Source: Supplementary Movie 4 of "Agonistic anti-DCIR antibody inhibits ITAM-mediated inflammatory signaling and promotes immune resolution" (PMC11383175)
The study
The authors make antibodies against DCIR, an inhibitory receptor on myeloid cells such as neutrophils and monocytes, and test them in knock-in mice carrying human DCIR, including in colitis induced by dextran sodium sulfate (DSS).

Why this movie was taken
It is the isotype-control antibody condition of the colitis experiment; companion movies show a mouse without DSS and mice given two different anti-DCIR antibodies. The mouse drank 3% DSS for 7 days and received control antibody (10 mpk, i.p.) on days 0 and 3. On day 7, under isoflurane, the distal colon was filmed in the living animal with a dual-band confocal laser endoscope (Cellvizio). Green: acriflavine, applied into the rectum, labels the colon crypts. Red: NE680, a neutrophil elastase stain injected i.v. 4 h earlier, used to show neutrophils and their activation. Single round field; scale bar 20 µm. Frame interval is not given and no clock is printed.

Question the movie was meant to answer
What do the crypts look like in this condition, are they intact or not, and how much red neutrophil signal is there, and where?

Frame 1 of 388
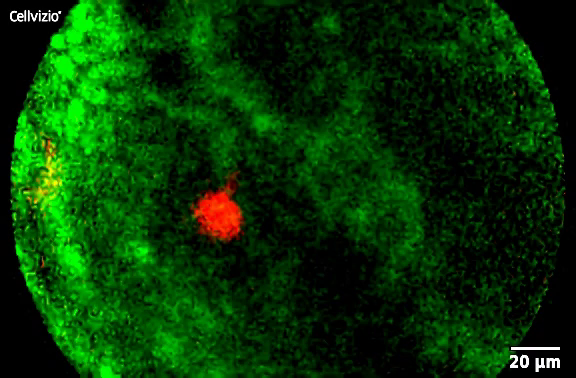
The tissue is the distal colon lining, where a single sheet of epithelial cells normally folds into closely packed crypts. Seen from the lumen, healthy crypts form regular rings of cells around round openings, separated by thin lamina propria. This sheet renews itself from stem cells at the crypt bases and keeps bacteria out. DSS injures it, and bacterial entry then draws in neutrophils, which release elastase. Human DCIR carries an inhibitory signal in these myeloid cells; the control antibody should leave it untouched, so this mouse shows the colitis against which the anti-DCIR antibodies are judged.

After seven days of DSS, this patch has lost recognisable crypt order: acriflavine marks a crowded band of cell-sized bodies, roughly 7–8 µm, along one edge, while the rest is diffuse, with ill-defined dark gaps and no complete crypt ring. Epithelial loss would explain this, though an off-focus plane or poor dye access could contribute.

Elastase signal is intense but local. One body about 20 µm across, with a short extension, exceeds a typical single neutrophil, so it is probably a small cluster or a cell surrounded by released enzyme. A second, fainter patch overlaps the acriflavine-rich band, suggesting elastase among the remaining cells.

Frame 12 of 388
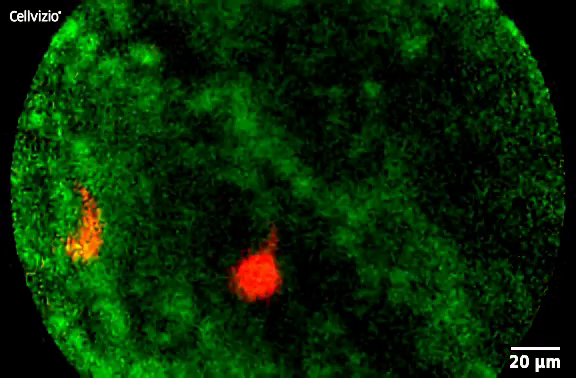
The elastase-positive bodies ride with the inflamed mucosa as it slides under the probe. The compact body, the second patch and the diffuse acriflavine-stained strand between crypt remnants all shift together by about 25–30 µm and keep nearly the same spacing. This is gut or probe movement, so there is no evidence of neutrophil crawling. The compact body also keeps its round outline and short extension, which fits a lodged cluster, but this is weak evidence: probes of this type record 9–50 frames per second (PMC5803490), so these eleven frames may span only about a second, too short for a neutrophil to crawl or reshape visibly.

The second deposit now appears as a crescent about 30 µm long, too long for one rounded neutrophil; it may be several cells or elastase spread along a tissue edge. Its signal strengthens as it moves inward from the field edge, where the probe's signal is weak and noisy, while the crowded acriflavine-positive cells beside it fade, perhaps with a shift in focus. Neither fresh elastase release nor sudden epithelial loss can be inferred. Still no complete crypt ring is visible.

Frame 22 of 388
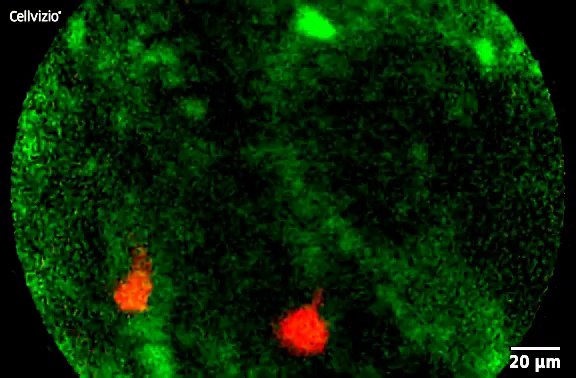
The inflamed mucosa is still sliding as one piece, and both elastase deposits ride with it. They, the diffuse acriflavine-stained strand and a small bright cell-sized spot all move about 28–30 µm in the same direction, so neither deposit shows independent crawling.

The second deposit does change form: its tail dims gradually while its base becomes a rounder body about 15 µm across. It now resembles the compact body with its short extension, which favours a neutrophil or small cluster trailing cytoplasm or released elastase over my earlier idea of enzyme spread along a tissue edge. Since the tissue is moving, the tail may simply be tilting out of focus rather than retracting.

The drift also brings in intensely acriflavine-stained bodies, the largest about 16 µm long. Acriflavine binds nucleic acids, so these may be damaged or shed epithelial cells, though stained debris is possible. The newly exposed mucosa still shows no complete crypt ring and no further elastase deposits.

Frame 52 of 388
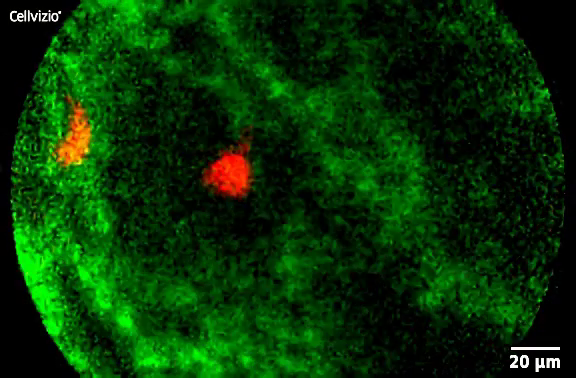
The mucosa first continues a short way, about 8 µm, in its earlier direction and then reverses, sliding back by more than 75 µm, and the elastase deposits go with it. Both travel alongside the acriflavine-stained strand. The gap between them narrows gradually by about 6 µm, most likely because soft tissue is being compressed or tilted, so crawling is still unproven.

The second deposit stretches again into a streak nearly 30 µm long as the tissue shifts. Its rounding in my last note was therefore reversible and probably reflected the viewing plane, which weakens the case for a rounded cell with a trailing tail.

The slide exposes a bright acriflavine-stained band that curves beneath both deposits toward the strand. Together they partly border a dark area over 100 µm wide, larger than a typical mouse colon crypt. It may be a stripped or distorted crypt region edged by surviving epithelium, though a mucosal fold is possible. The compact deposit lies inside it, while the streak overlaps its stained margin. No further elastase-positive bodies appear.

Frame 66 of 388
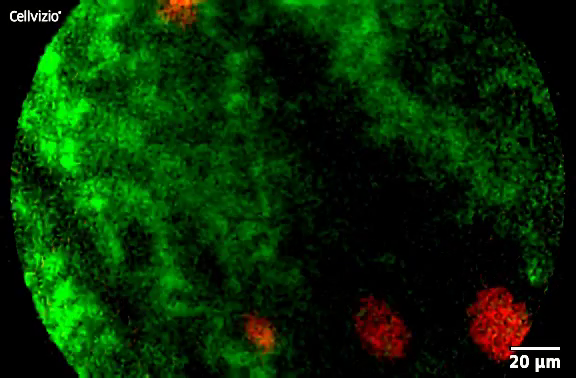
The control-antibody mucosa holds more neutrophil elastase than the first patch suggested. As the tissue slides another 70 µm or so, three further elastase-positive bodies enter view in step with the compact deposit and the diffuse strand, so they were already there and were not recruited during this interval. The smallest, roughly 15 µm long, lies at the margin of acriflavine-stained tissue. The other two, about 25–30 µm, sit in a dark zone with almost no acriflavine, probably denuded lamina propria or a lumen holding exudate. They are too large for single neutrophils, so clusters or enzyme released around cells are likelier. Their dimmer, grainy signal could mean less active elastase or simply greater depth.

The bright acriflavine-stained band does not reach the strand as I suggested; it folds into a narrow, open arch around a dark gap, which weakens the idea of one large crypt rim. The arch may be a distorted crypt remnant, but its fading with movement probably reflects focus. No complete crypt ring appears.

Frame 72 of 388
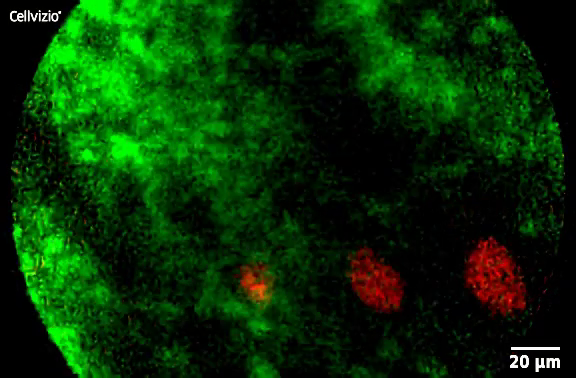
The elastase-positive bodies remain fixed in the mucosa, so the interval adds no evidence of neutrophil migration or new recruitment. The three bodies and the acriflavine-stained strand slide together by about 20 µm, with the bodies' spacing almost unchanged, and the compact deposit leaves the field with them.

The two larger bodies now look like smooth, similarly tilted ovals about 25–32 µm long, and the three lie in a row roughly 48 µm apart. That is close to crypt spacing in mouse colon, so neutrophils and elastase may have collected in crypt lumens, as in the crypt abscesses of other colitis models. With no epithelial ring around them, clusters in denuded lamina propria remain equally possible. The smallest body still overlaps acriflavine-stained tissue.

Along the stained side, crowded cell-sized bodies brighten gradually, but the arch-like remnant blurs and no complete crypt appears. Changing focus explains this better than epithelial repair or loss.

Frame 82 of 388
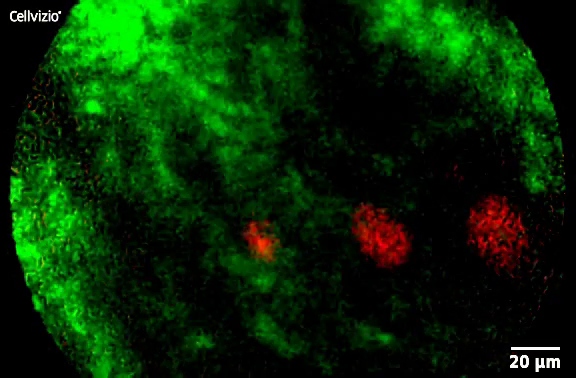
The elastase-positive bodies stay lodged in the inflamed mucosa, with no sign of migration or new recruitment. All three slide about 18 µm with the acriflavine-stained strand and tissue margin, pausing once on the way, and stay in a row 48–50 µm apart. The two larger bodies remain ovals in the dark zone, although the outermost becomes patchier and dimmer. That could be a change in depth, so it does not show elastase loss or neutrophil death. A faint elastase trace about 30 µm from this body travels with it and is probably a deeper neutrophil or a little released enzyme.

On the stained side, the crowded patch thins into slanting streaks and a narrow curved band beside a dark gap, while one bright spot about 6 µm wide persists, perhaps a single stained cell. The band could be the wall of a distorted crypt, but it never closes into a ring. None of the larger elastase bodies gains an epithelial rim either, so crypt abscesses remain unproven.

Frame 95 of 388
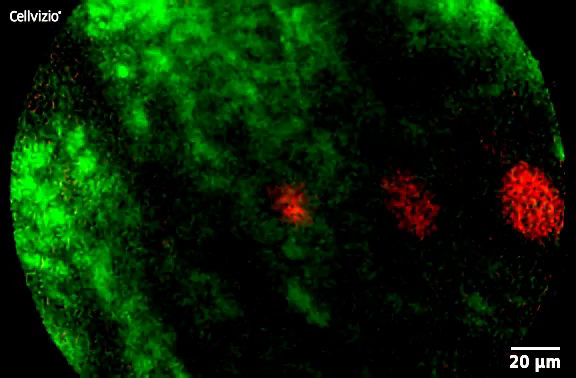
The elastase-positive bodies remain lodged in the inflamed mucosa, with no sign of crawling or new recruitment. All three slide about 19 µm with the bright acriflavine-stained spot, mostly at the start and end of the interval, and their spacing stays at 48–50 µm.

Their signals now change in opposite directions: the outermost body brightens into a dense oval about 33 µm long, while its middle neighbour dims and turns patchy. A tilt of the tissue through the focal plane would do this, and the outermost body's recovery means its earlier fading was not lasting elastase loss. A burst of enzyme activity in one cluster cannot be excluded, but is less likely during such movement.

On the stained side, more cell-sized bodies of 8–10 µm come into view, probably surviving or shed epithelial cells. The curved band beside the dark gap fades without closing, so the case for a crypt wall weakens, and no elastase body has gained an epithelial rim.

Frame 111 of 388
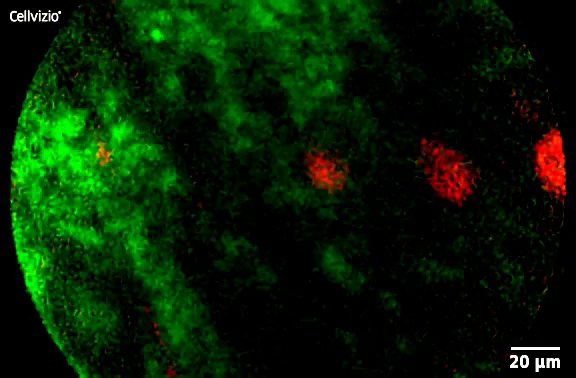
Neutrophil elastase now also appears within the cell-rich, acriflavine-stained tissue, at a scale that fits individual neutrophils. A spot about 6–10 µm across strengthens gradually among the crowded bodies, from barely visible flecks, and keeps its place beside the same bright cell as the mucosa slides about 20 µm. It is probably one neutrophil within or beneath surviving epithelium. Stronger enzyme activity could explain the rise, but movement into better focus is likelier. Dye overlap is less likely, because brighter acriflavine-stained neighbours lack this signal.

A thin, broken elastase trail nearly 30 µm long also enters along the edge of a stained band. It could be released enzyme or neutrophils lined up in a tissue gap or vessel.

The middle body regains its dense oval form, so its earlier dimming was reversible, while the outermost body is being carried out of view. Small dark gaps open in the stained tissue, but none has a complete crypt ring.

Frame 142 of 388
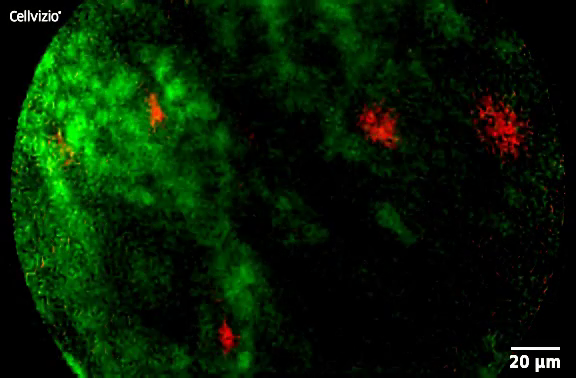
Neutrophil elastase is now well established inside the acriflavine-stained, cell-rich mucosa as well as in the dark zone. The spot among the crowded cells strengthens steadily and lengthens to about 15–17 µm as separate flecks above it join the main signal. This could be a stretched neutrophil, two touching cells or leaked enzyme, so my single-cell reading is less secure. The rise may mean more active elastase, but better focus remains likelier: the mucosa slides about 28 µm as one piece, and the spot keeps its distance from the two dark-zone bodies, so it is not crawling detectably.

The broken trail leads to a compact body about 8 by 14 µm, near single-neutrophil size. The trail fades while the body persists, which fits a neutrophil with released enzyme or a process leaving focus. A grainier elastase patch enters at the tissue's edge.

Early in the slide, two narrow dark openings lie side by side in the stained tissue, separated by a thin shared wall. The clearer one, roughly 12 by 21 µm, is walled on every side but its faint lower end, making this pair the most crypt-like outline so far; it then blurs. Both dark-zone bodies turn ragged, as they have reversibly before. Stained bands also partly enclose a dark gap about 50 µm wide, perhaps a distorted crypt, but no ring is clearly complete.

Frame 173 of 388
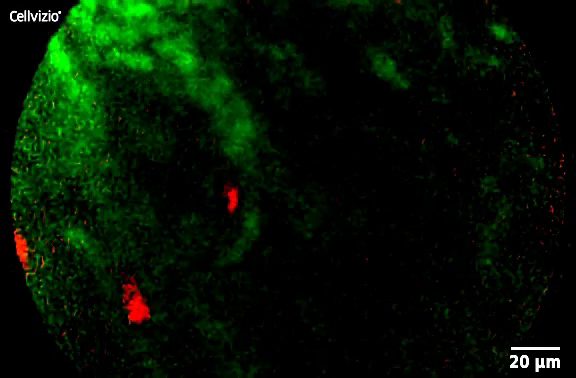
Elastase-positive neutrophils or clusters now appear around the margin of what may be a damaged crypt. As the mucosa slides about 60 µm, acriflavine-stained bands come to flank a dark gap roughly 65 by 75 µm, one hooking beneath the compact elastase body on its inner edge. This strengthens the case for a distorted or dilated crypt that has lost part of its epithelium, but the far side stays open and a fold between crypts is possible.

The compact body's trail returns along the inner edge of the band, then disappears again, leaving a body about 5 by 12 µm. That favours changing focus over fresh elastase release. The spot among the crowded cells also fades before leaving, although its stained neighbours stay bright, so its earlier strengthening was probably focus too.

A new deposit about 20 µm long, probably a small cluster, enters with the tissue and stays 56–58 µm from the compact body. Another appears at the field edge and a third passes briefly through the opposite side. Elastase is therefore widespread, but still without evidence of crawling.

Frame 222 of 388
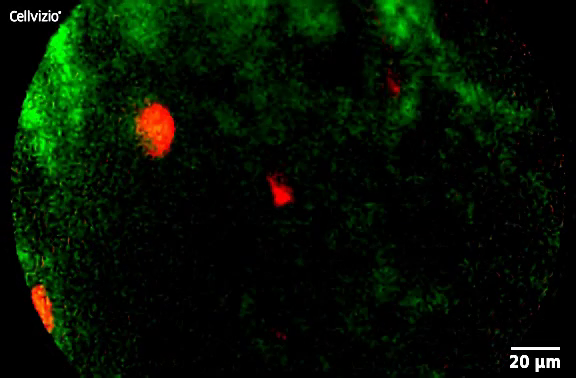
The control-antibody mucosa continues to reveal large neutrophil elastase deposits, but still no neutrophil crawling. The deposit first seen at the field edge proves to be a dense oval about 14 by 22 µm, probably a cluster or enzyme held around cells. It stays about 57 µm from the next deposit as the mucosa slides roughly 75 µm. The compact body's gap to that deposit widens gradually from 58 to 64 µm, but the body stays beside its hooked acriflavine-stained band, so stretching or tilting of soft tissue explains this better.

The oval also carries acriflavine signal, unlike the two smaller bodies. Exposed DNA from damaged neutrophils could explain this, though signal overlap between channels is possible. Another such deposit enters behind it.

The hooked band now forks, with one arm running away from the gap, while the gap's opposite flank fades. This could be a wall shared by two distorted crypts, but a fold fits as well, weakening my single-crypt reading; no complete ring appears.

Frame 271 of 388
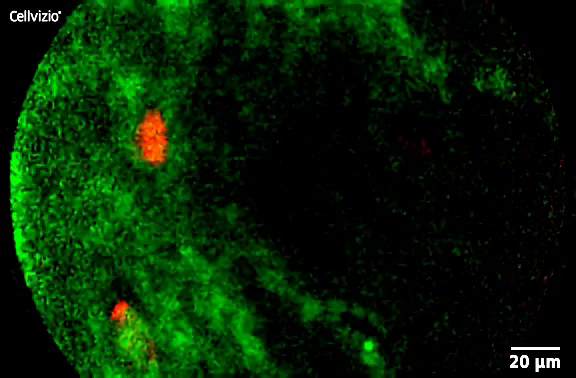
The mucosa keeps its elastase-positive deposits lodged in place, and still no neutrophil crawls. The tissue carries them more than 75 µm, fastest at the end. The gap between the two ovals grows only gradually, from about 91 to 95 µm, which fits soft tissue stretching. The leading oval and the small body beside it simply leave the field.

The remaining oval, about 12 by 22 µm, now lies in diffuse acriflavine-stained tissue. The departing oval looked less acriflavine-rich as it left the stained side, so stained tissue overlapping the deposits explains their mixed signal better than the exposed DNA I suggested.

A new deposit enters this tissue: a body about 8 µm across, near single-neutrophil size, next to a weaker patch of mixed signal, perhaps leaked elastase around cells.

Several stained bands, one with a bright cell-sized body, now run obliquely below a dark area over 100 µm wide. They could be surviving walls of distorted crypts beside denuded mucosa, or a fold, but none closes into a ring.

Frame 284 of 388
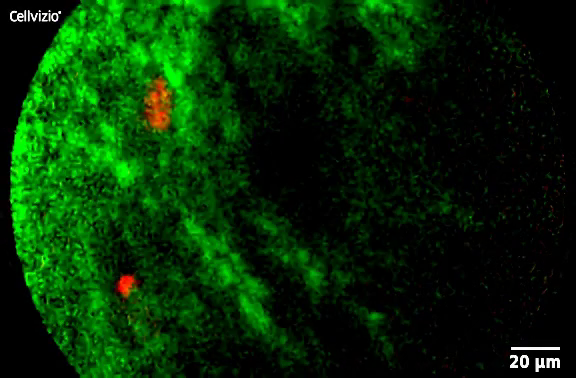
The inflamed mucosa still holds its two elastase deposits in place, and neither shows neutrophil crawling. The oval and the small body move about 11–14 µm with the acriflavine-stained bands, and the gap between them changes by only about 2 µm, within what soft tissue can stretch.

The small body becomes a compact, rounded spot about 8 µm across, which strengthens the single-neutrophil reading. The mixed patch beside it fades gradually in both elastase and acriflavine while the body stays bright. The patch is therefore probably a separate structure leaving focus, which weakens my suggestion that it was elastase leaked from this cell. The oval keeps its outline but turns dim and patchy, mostly at the end, as cell-sized acriflavine-stained bodies brighten around it. A local tilt through the focal plane fits best; bleaching should have dimmed the small body too.

Two oblique bands persist with a dark gap between them, perhaps the walls of a distorted crypt or a fold, but no complete ring forms.

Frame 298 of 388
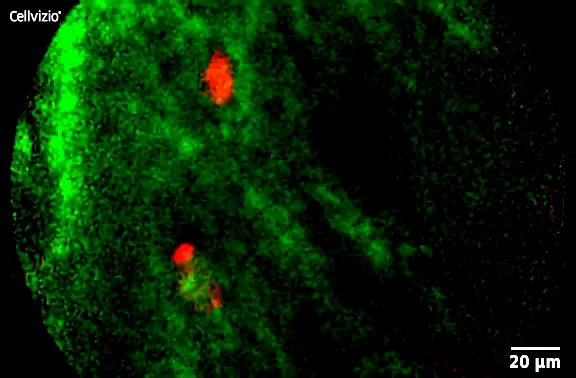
The control-antibody mucosa keeps its elastase deposits lodged in place. The oval and the small body ride with the tissue for about 27 µm, slowly, then with a pause, then mostly at the end, and their spacing changes by only about 2 µm, so neither shows crawling.

During the final slide, the mixed patch reappears in its old position beside the small body and the oval becomes dense again, while acriflavine in the surrounding tissue dims. This supports focus as the cause of the earlier fading. The patch now has an acriflavine-stained middle and a second elastase spot at its far end, about 22 µm from the small body. It may be a small cluster or a damaged cell with neutrophils against it, so a link to the small body is plausible again.

The slide also brings in a nearly straight acriflavine-stained band, about 95 µm long, with a darker gap beyond it. It is probably a strip of surviving epithelium or a fold edge; no complete crypt ring appears.

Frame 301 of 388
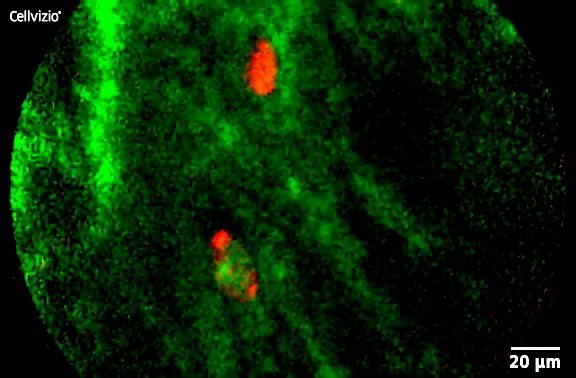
The inflamed mucosa keeps its neutrophil elastase lodged in place while sliding steadily by about 16–18 µm. The oval and the small body travel with the straight acriflavine-stained band, and their spacing changes by only about 1 µm, so there is still no sign of crawling or new recruitment.

The mixed patch sharpens into an oval about 15 by 25 µm, with acriflavine in its mottled interior and elastase along part of its rim, joining the small body at one end to the second spot at the other. It is too large for one typical epithelial cell, so my idea of a single damaged cell is less likely. Neutrophils or released enzyme around a clump of damaged cells would fit, but clearer focus probably explains why the link appears now.

More stained tissue enters beyond the straight band, across a dark gap roughly 20 µm wide. The band is therefore not the mucosa's outer edge; it could flank a distorted crypt or a fold, but no ring closes.

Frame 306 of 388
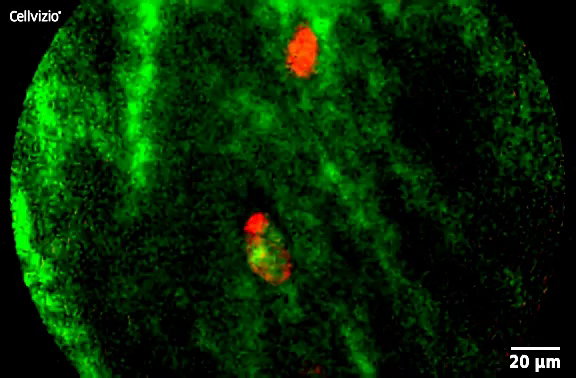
The inflamed mucosa still carries its neutrophil elastase as fixed deposits. The oval and the small body slide about 16–18 µm with the acriflavine-stained bands, more slowly midway, and their spacing changes by only about 1.5 µm, within what soft tissue can stretch, so neither shows crawling.

The mixed patch changes late in the slide: its distinct second elastase spot dims and blends into a thinner, more continuous rim around the acriflavine-stained, mottled interior, while the small body stays bright. The spot may therefore be a thicker part of an elastase-bearing rim rather than a separate neutrophil, which weakens that earlier reading. Enzyme coating a clump of damaged cells would fit, as would a neutrophil cluster with mixed staining; a small focus change probably explains the shift.

The slide also brings in strongly stained tissue beyond the straight band. A faint oblique strand runs between them, bordering dark gaps on either side. They may be linked walls of distorted crypts or a folded surface, but no complete crypt ring appears.

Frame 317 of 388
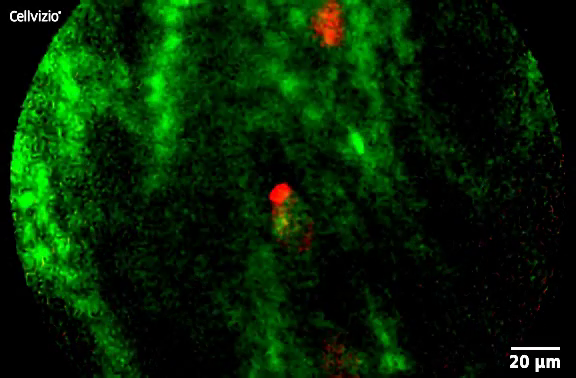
The inflamed mucosa keeps its elastase deposits lodged in place. The oval and the small body ride about 16 µm with the straight acriflavine-stained band, stalling midway and moving faster at the end. Their spacing is essentially unchanged, so neither crawls.

The mixed patch's second elastase spot returns as a distinct point early on, then fades along with most of the acriflavine-stained interior, while the small body stays bright. This weakens my continuous-rim reading: the patch is more likely a clump with separate elastase foci at different depths. The oval also turns patchy late, as it did reversibly before. A tilt through the focal plane explains both better than enzyme loss.

A dim, grainy elastase deposit about 15 µm wide rides in with the tissue, probably a deeper cluster that was already there. A spot of about 5 by 10 µm brightens on an oblique strand, perhaps one surviving or damaged epithelial cell. Stained tissue arches over a dark gap beside the straight band, perhaps part of a crypt wall, but remains open below.

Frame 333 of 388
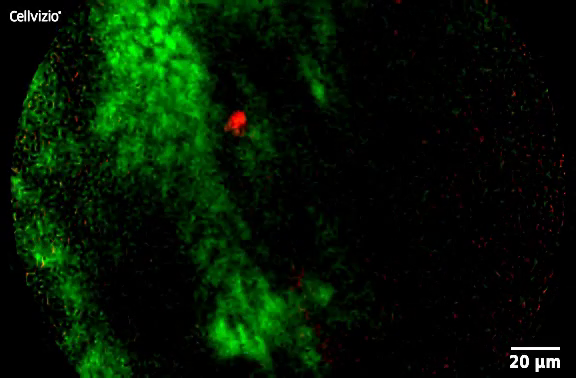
The mucosa's straight acriflavine-stained band now proves to be one margin of a wider, cell-rich sheet. About midway through the interval, crowded bodies roughly 5–8 µm across fill in beside it, making a patch about 45 µm wide that narrows into an oblique strip. It is probably surviving epithelium, though packed inflammatory cells could look similar. Filling this fast fits a shift of focal plane, not repair. No crypt opening appears, and the arch over the dark gap fades, weakening its reading as a crypt wall.

The small elastase-positive body rides about 35 µm with the tissue and keeps its near-single-neutrophil size. It lies in a narrow dark gap beside the sheet, without detectable crawling. The mixed patch and its second elastase spot fade by midway, so that clump again separates from the body by depth. The oval leaves the field. The grainy deposit disappears, briefly returns and thins to flecks, consistent with a deeper source rather than fresh elastase release.

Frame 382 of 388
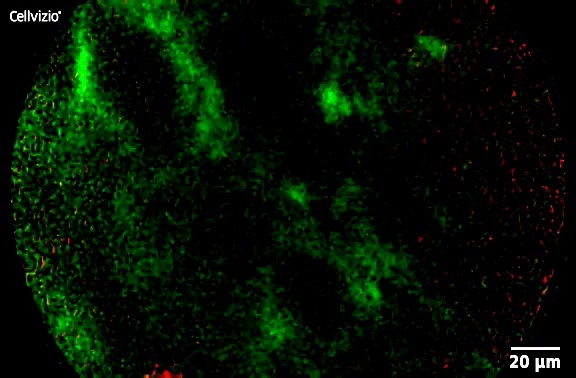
The control-antibody mucosa still shows elastase fixed in place beside broken-up epithelium as new tissue slides in, fastest late in the interval. The small elastase-positive body leaves the field with the cell-rich sheet, so this is not migration. Before it goes, the mixed patch and its second spot return beside it and the grainy deposit briefly widens; all then vanish, as expected of foci at other depths rather than bursts of enzyme release. A new strong deposit, at least 15 µm wide, enters at the field edge with the tissue, so it was probably already there.

The sheet gives way to a narrower band, which with a streak of acriflavine-stained tissue flanks a dark gap about 30 µm wide. Beyond them lie separate stained clumps, some loosely bordering another gap. They are probably remnants of damaged crypts, although folds and uneven focus could break up intact tissue similarly. Neither gap closes into a ring, so this patch still offers no clearly intact crypt.

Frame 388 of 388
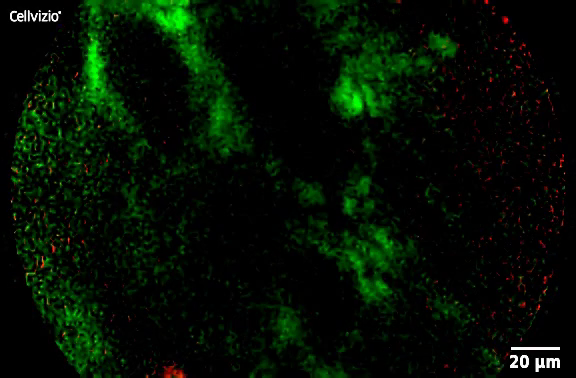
The control-antibody mucosa ends with broken acriflavine-stained tissue and elastase still fixed in place. The streak and band slide together by about 5 µm, mostly early, and the dark gap between them keeps its width without closing into a ring. Over the same interval, stained tissue fills in around the brightest clump and partly joins it to its smaller neighbour, while other small clumps dim. These are therefore probably exposed parts of one uneven surface at different depths, which weakens my reading of them as separate crypt remnants; repair this fast is implausible.

The elastase deposit stays cut off by the field edge and shifts a few micrometres with the tissue, so neither its full size nor any crawling can be judged. Many of the pinpoint specks near the field margins keep their places as the tissue slides, so they are probably probe noise rather than scattered neutrophils.

Across the movie, no clearly intact crypt ring appeared, and elastase was patchy but recurrent, in dark zones and beside stained tissue. That fits DSS injury with neutrophil infiltration, but this movie alone cannot show what DCIR contributes.

